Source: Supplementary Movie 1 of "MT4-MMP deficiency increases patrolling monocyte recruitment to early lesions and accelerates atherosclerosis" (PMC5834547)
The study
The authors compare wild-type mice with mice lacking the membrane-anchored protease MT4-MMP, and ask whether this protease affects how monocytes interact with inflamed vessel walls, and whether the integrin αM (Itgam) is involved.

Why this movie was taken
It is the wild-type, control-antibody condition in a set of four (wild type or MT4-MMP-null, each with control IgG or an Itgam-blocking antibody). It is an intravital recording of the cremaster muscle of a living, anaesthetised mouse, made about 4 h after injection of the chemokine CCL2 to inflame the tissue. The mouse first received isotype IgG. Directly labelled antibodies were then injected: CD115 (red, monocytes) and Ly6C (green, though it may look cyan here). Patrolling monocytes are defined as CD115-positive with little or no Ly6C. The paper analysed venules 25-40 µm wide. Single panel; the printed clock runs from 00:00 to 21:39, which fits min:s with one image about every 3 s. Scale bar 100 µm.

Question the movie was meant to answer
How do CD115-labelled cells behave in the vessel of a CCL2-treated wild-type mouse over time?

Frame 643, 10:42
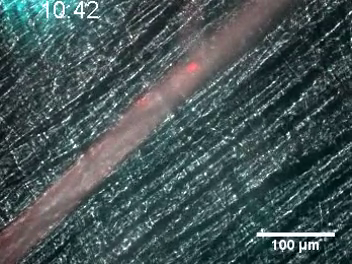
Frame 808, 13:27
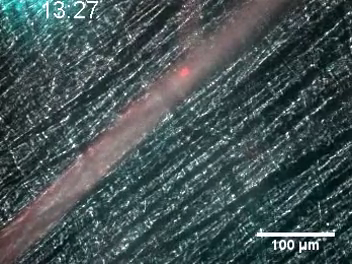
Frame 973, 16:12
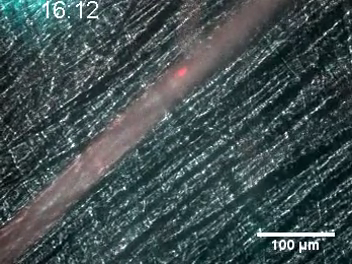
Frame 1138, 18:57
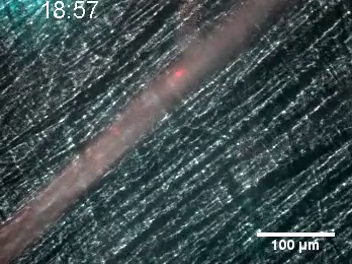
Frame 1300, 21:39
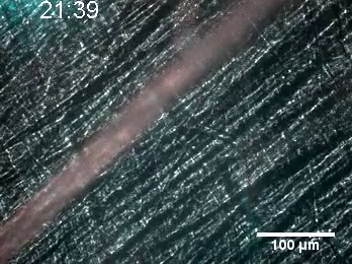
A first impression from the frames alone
Two separate CD115 signals appear downstream just after the arrested monocyte lets go. Seen: after nearly eight minutes of near-arrest the second monocyte edges forward, releases at about 20:18-20:21, and its old site empties. At 20:24 there are two discrete CD115 spots downstream of that site. One is larger, by the side wall about 100 µm away; the other is smaller, nearer mid-vessel, about 60 µm away. The notes describe only one departing cell. Inference: the larger spot fits the released cell at rolling speed, although it lies close to where the faint first monocyte was and could be that cell brightening. The smaller spot could be (a) a second rolling monocyte that struck or dislodged the arrested one, (b) a membrane fragment or tether torn from the rear of a cell whose last adhesions were strong, or (c) an encoding ghost. The first two would give the release a mechanical explanation that the notes leave open.

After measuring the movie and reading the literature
Faint spot behind departing monocyte: compression ghost likely
When one long-stuck white blood cell lets go and rolls away, faint red specks follow it in all six images, but video compression of a single fast red cell can make similar specks, so they are not good evidence for a second cell or a torn-off piece.

What cannot be tested here: the uncompressed images are not available and the original codec is unknown. This is one release of one cell.

Seen: a CD115-positive monocyte, nearly still for minutes, lets go between 20:18 and 20:21 and rolls out of the field. It can be followed through six successive images at about 12-20 um/s, including 20:21, which the first reader missed. The larger spot is therefore the released cell, not the faint first monocyte. Its total red signal hardly changes at release. In 12 of 12 earlier frames nothing notable approaches from upstream, so a collision has no support, though a very fast cell could slip between images.

Also seen: a dim speck a few pixels wide at 20:24 and 20:27, as reported. Weak specks lie upstream of the cell, on its own wall path, in 6 of 6 frames and vanish when it leaves; quiet frames average 0.38 in the whole vessel. So this is not random noise.

Inferred: what the specks are. At 20:27, where the speck is reddest, brightness does not rise, unlike the cell. I painted a single red blob along the same positions and re-encoded it. Without lossy coding there were no specks. MPEG-4 q8 made upstream specks in 27 of 50 frames against 3 of 50 downstream, similar in look and with little luma. A painted real companion kept its luma, which the speck at 20:27 lacks. One cell is thus enough to give such specks.

The match is incomplete. With one blob, specks in all five frames arose in 2 of 80 runs, and a near speck as strong as at 20:27 in 0 of 80; simulated specks lie farther back; H.264 and MJPEG rarely make them. A painted companion was not clearly better, with 6 of 80 and 0 of 80. I put compression at 55%, a tether or fragment at 20%, a particle or streak at 15%, a second cell at 4%.

The other three movies give no clear repeat, but no matching release either. The paper's Fig. 4 and Supplementary Fig. 7 plot counts, flux, velocity, distance and confinement, not release events. Tethers behind rolling neutrophils are well known, monocyte tethers after MCP-1 are known from force measurements, and detachment of patrolling monocytes is known.

The release is real and ordinary. The second signal should not be used to explain it without the raw images.

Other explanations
(1) Membrane tether or torn fragment: about 20%. For: upstream only, same wall path, 6 of 6 frames, about 17-43 um behind; persistence and strength at 20:27 exceed ghost-only simulation. Against: no measurable signal loss, dY near zero at 20:27, tethers are 110-200 nm wide and hard to image in vivo; measured neutrophil tethers reach 30 um, shorter than the 40 um gap at 20:24.
(2) Small labelled particle or flow streak, platelets included: about 15%. For: red streaks are common in early frames. Against: 0.38 specks per quiet frame over the whole vessel, and these track one cell.
(3) Second CD115+ cell that hit or dislodged the first: about 4%. Against: in 12 of 12 frames from 19:45 to 20:18 nothing upstream exceeded Cr 6.0; specks are irregularly spaced and only 16-18% of the cell. A fast free-flowing cell could be missed at 3 s.
(4) Large spot is the first monocyte brightening: excluded by the continuous track. About 6% left for something else.

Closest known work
Nearest: PMC8230032 (opened), review of neutrophil tethers in vitro and in vivo: breaking at the anchor gives a speed jump, breaking mid-tether leaves elongated fragments behind (Marki 2021, cited there, not opened). Same: membrane upstream of a rolling cell. Differs: neutrophils, resolved structures, fragments left behind rather than following.
PMC4928115 (opened): tethers 1.2-30.1 um, microjumps; flow chamber.
PMC3656870 (opened): THP-1 monocyte tethers on VCAM-1 after MCP-1 (CCL2), force microscopy.
PMC5742122 (opened): most patrollers in plaque-prone arteries eventually detach into the circulation.
PMC7806483 (not opened): neutrophil trails.
Left as new, only if the specks are real: CD115-bearing material following one detached monocyte in vivo.

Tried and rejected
Incoming cell: none seen in 12 of 12 frames. Loss of mass at release: none measurable. Simple after-image at the exact previous position: 0.2-7.7, so not a plain repeat of the last image. Spliced or repeated frames: none. Trails in cyan rollers: inconsistent. Pooled profiles of all fast red spots: confounded by flow streaks in early frames. Companion-present simulation: loses many frames and does not match better on persistence.

